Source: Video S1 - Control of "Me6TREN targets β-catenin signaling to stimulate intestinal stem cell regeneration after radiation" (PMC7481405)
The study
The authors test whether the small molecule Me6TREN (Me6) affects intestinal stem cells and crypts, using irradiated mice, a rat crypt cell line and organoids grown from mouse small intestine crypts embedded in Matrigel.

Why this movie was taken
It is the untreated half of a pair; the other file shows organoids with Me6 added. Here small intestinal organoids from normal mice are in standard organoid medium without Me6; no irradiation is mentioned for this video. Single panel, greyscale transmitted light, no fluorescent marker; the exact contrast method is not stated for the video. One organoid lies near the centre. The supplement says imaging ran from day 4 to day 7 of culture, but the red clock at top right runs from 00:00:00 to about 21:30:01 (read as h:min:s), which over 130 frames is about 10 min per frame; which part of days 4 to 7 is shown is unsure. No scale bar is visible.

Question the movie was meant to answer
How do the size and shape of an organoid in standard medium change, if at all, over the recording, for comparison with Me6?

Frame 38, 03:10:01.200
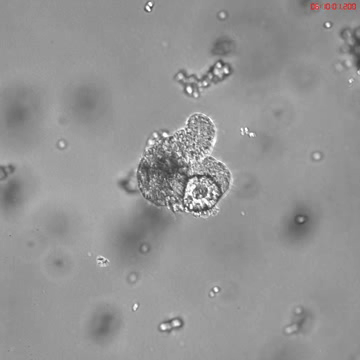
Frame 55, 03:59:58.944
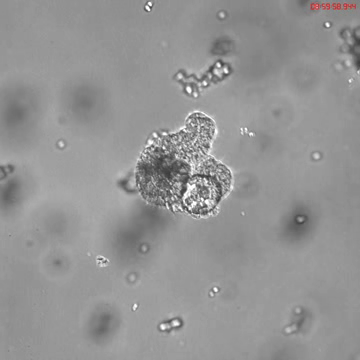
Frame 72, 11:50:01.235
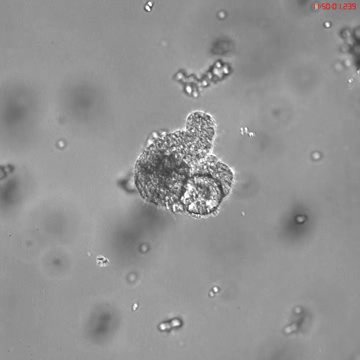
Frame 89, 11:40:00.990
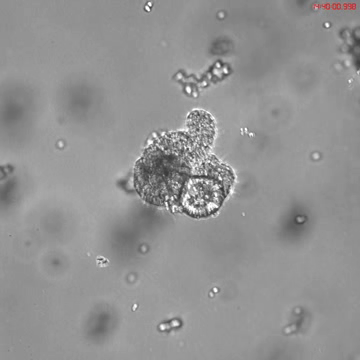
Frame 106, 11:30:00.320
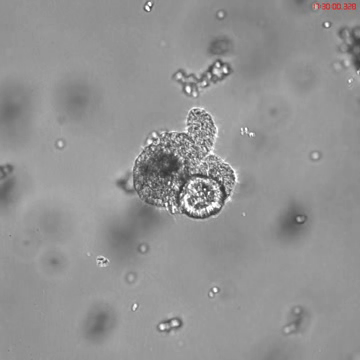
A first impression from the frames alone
One compartment opens into a ring of radially striped wall and outgrows the rest of the organoid. The frames show a small dark centre inside a thick bright ring at frame 38. By frames 104-130 it is a broad granular centre inside a thinner, evenly striped ring, and the rim has become part of the organoid's outer edge. The body widens by about a quarter, but the compartment by about a third. Radial stripes with a thinning wall are what columnar cells around an expanding lumen would give. Inference: this may be a second crypt bud or a lumen domain growing along the viewing axis. Budding scored from the outline would miss it, so the statement that no new bud forms may be too strong. Because the wall thins as the perimeter grows, much of the widening could be cell stretching or spreading around a filling lumen, with modest added tissue.

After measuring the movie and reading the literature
Organoid bud opens a cavity, its wall thins
In one untreated mouse gut organoid, a round compartment already there at the start fills out during the movie: its apparent hollow centre grows about five-fold in area while its wall looks a third thinner, so the area of wall in view hardly changes.

The observation is real, in one compartment of one control organoid. A round, dark-rimmed compartment lies over the lower right of the body from the first frame. Between frames 38 and 130 its outline grows 1.6-fold in area and 27% in diameter. Its centre, at first a small dark spot, becomes a granular disc with 5.1 times the area. The bright wall thins from 11.7 to 8.0 pixels on all sides. The rest of the silhouette grows by about 9% in area, with main-lobe edges moving out 11-19%. The rim joins the outer contour by about frame 89.

What this means is less sure, because the deciding test, a z-stack with markers, does not exist. Focus drift alone is a poor explanation: the rim keeps its optical profile while it moves outward and the wall thins. But focus was not perfectly steady. One debris cluster sharpens between frames 38 and 55, and another pair blurs late, so part of the inner-edge change could be optical.

The paired Me6 movie helps. There a bud seen side-on has a clear striped wall around a slit, which opens into a wide granular space as the wall goes from about 17 to 12 pixels. A second ring thins from 13.5 to 11. That is 2 of 5 compartments; a third shows no trend, a fourth does not thin and a fifth could not be measured. So opening is common to both organoids but not to every compartment.

The interpretation needs three corrections. First, the compartment was not born during the movie; it is already 35 pixels wide at frame 1. It shows that a bud can overlap the body, not that one was missed. Second, the proposed test, constant annulus area, gives x1.05, which looks like pure stretching only for a tube seen end-on. For a sphere the same radii give 1.5 times more wall volume. Counting wall stripes failed its control, because ordinary texture gives more peaks on a larger circle too. Third, crypt bud versus villus-like lobe is undecided.

The paper shows this organoid in Figure S5, with the ring larger in later panels, but reports only size and budding (Figures 4 and 5). The panels say days 4 to 7 while the clock spans 21.5 hours, so hourly rates are uncertain.

Lumen size reshaping intestinal organoids is established (PMC11999871), as is epithelial growth around a lumen (PMC9388485). I judge this ordinary organoid growth; what is left is one measured case.

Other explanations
1. Focal-plane drift across a fixed or slowly growing dome makes the ring seem to open: about 12%. For: one plane; debris sharpness changes between frames 38 and 55 and after 105. Against: rim profile is stable while the wall thins, and the rim itself moves out by 27%. Not excluded for part of the inner-edge change.
2. A new crypt bud born along the viewing axis during the movie: about 5%. Against: the compartment is already 35 px wide at frame 1.
3. Loose debris or a dead-cell clump: under 3%. Against: continuous rim, all-round wall, steady growth.
Within the best explanation, stretching alone against stretching plus added tissue is undecided; I lean to the second (about 65%) only because organoids of this age normally proliferate. Crypt bud against villus-like cystic lobe needs Lgr5 or lysozyme staining.

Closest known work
Nearest opened: PMC11999871 (passages): mouse intestinal organoids; lumen volume and crypt opening measured over time, epithelial height included in theory and measurements. Same: lumen size and wall thickness as linked variables in a crypt domain. Differs: inflation there was drug-driven (PGE) and budded crypts kept their geometry; here one compartment of unknown identity widens untreated. Left as new: only this single measured case.
PMC9388485 (passages): light-sheet tracking of budding organoids and enterocysts; epithelial volume grows with nuclear number. Same: epithelium growing around a lumen. Differs: true 3-D, from single cells; this thinning not found in the passages read.
PMC7644937 (passages): review; buds are crypt-like domains and dying cells are shed into the central lumen, which fits a granular centre.
Not opened, abstracts only: PMC12164025 and PMC9858500, lumen pressure and curvature in crypt shape.

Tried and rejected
- Stripe counting to tell added from stretched cells: failed its control on main-lobe texture.
- Circle fit to the main lobe failed because debris captured the edge; replaced by edge kymographs.
- First silhouette mask merged with debris, giving a false area jump; replaced.
- Phase correlation on blurred debris gave unreliable shifts.
- Early area of the Me6 left ring overlaps a neighbour and is not trusted; Me6 upper-left wall could not be measured.
- A new bud along the viewing axis: rejected, since the compartment is there at frame 1.

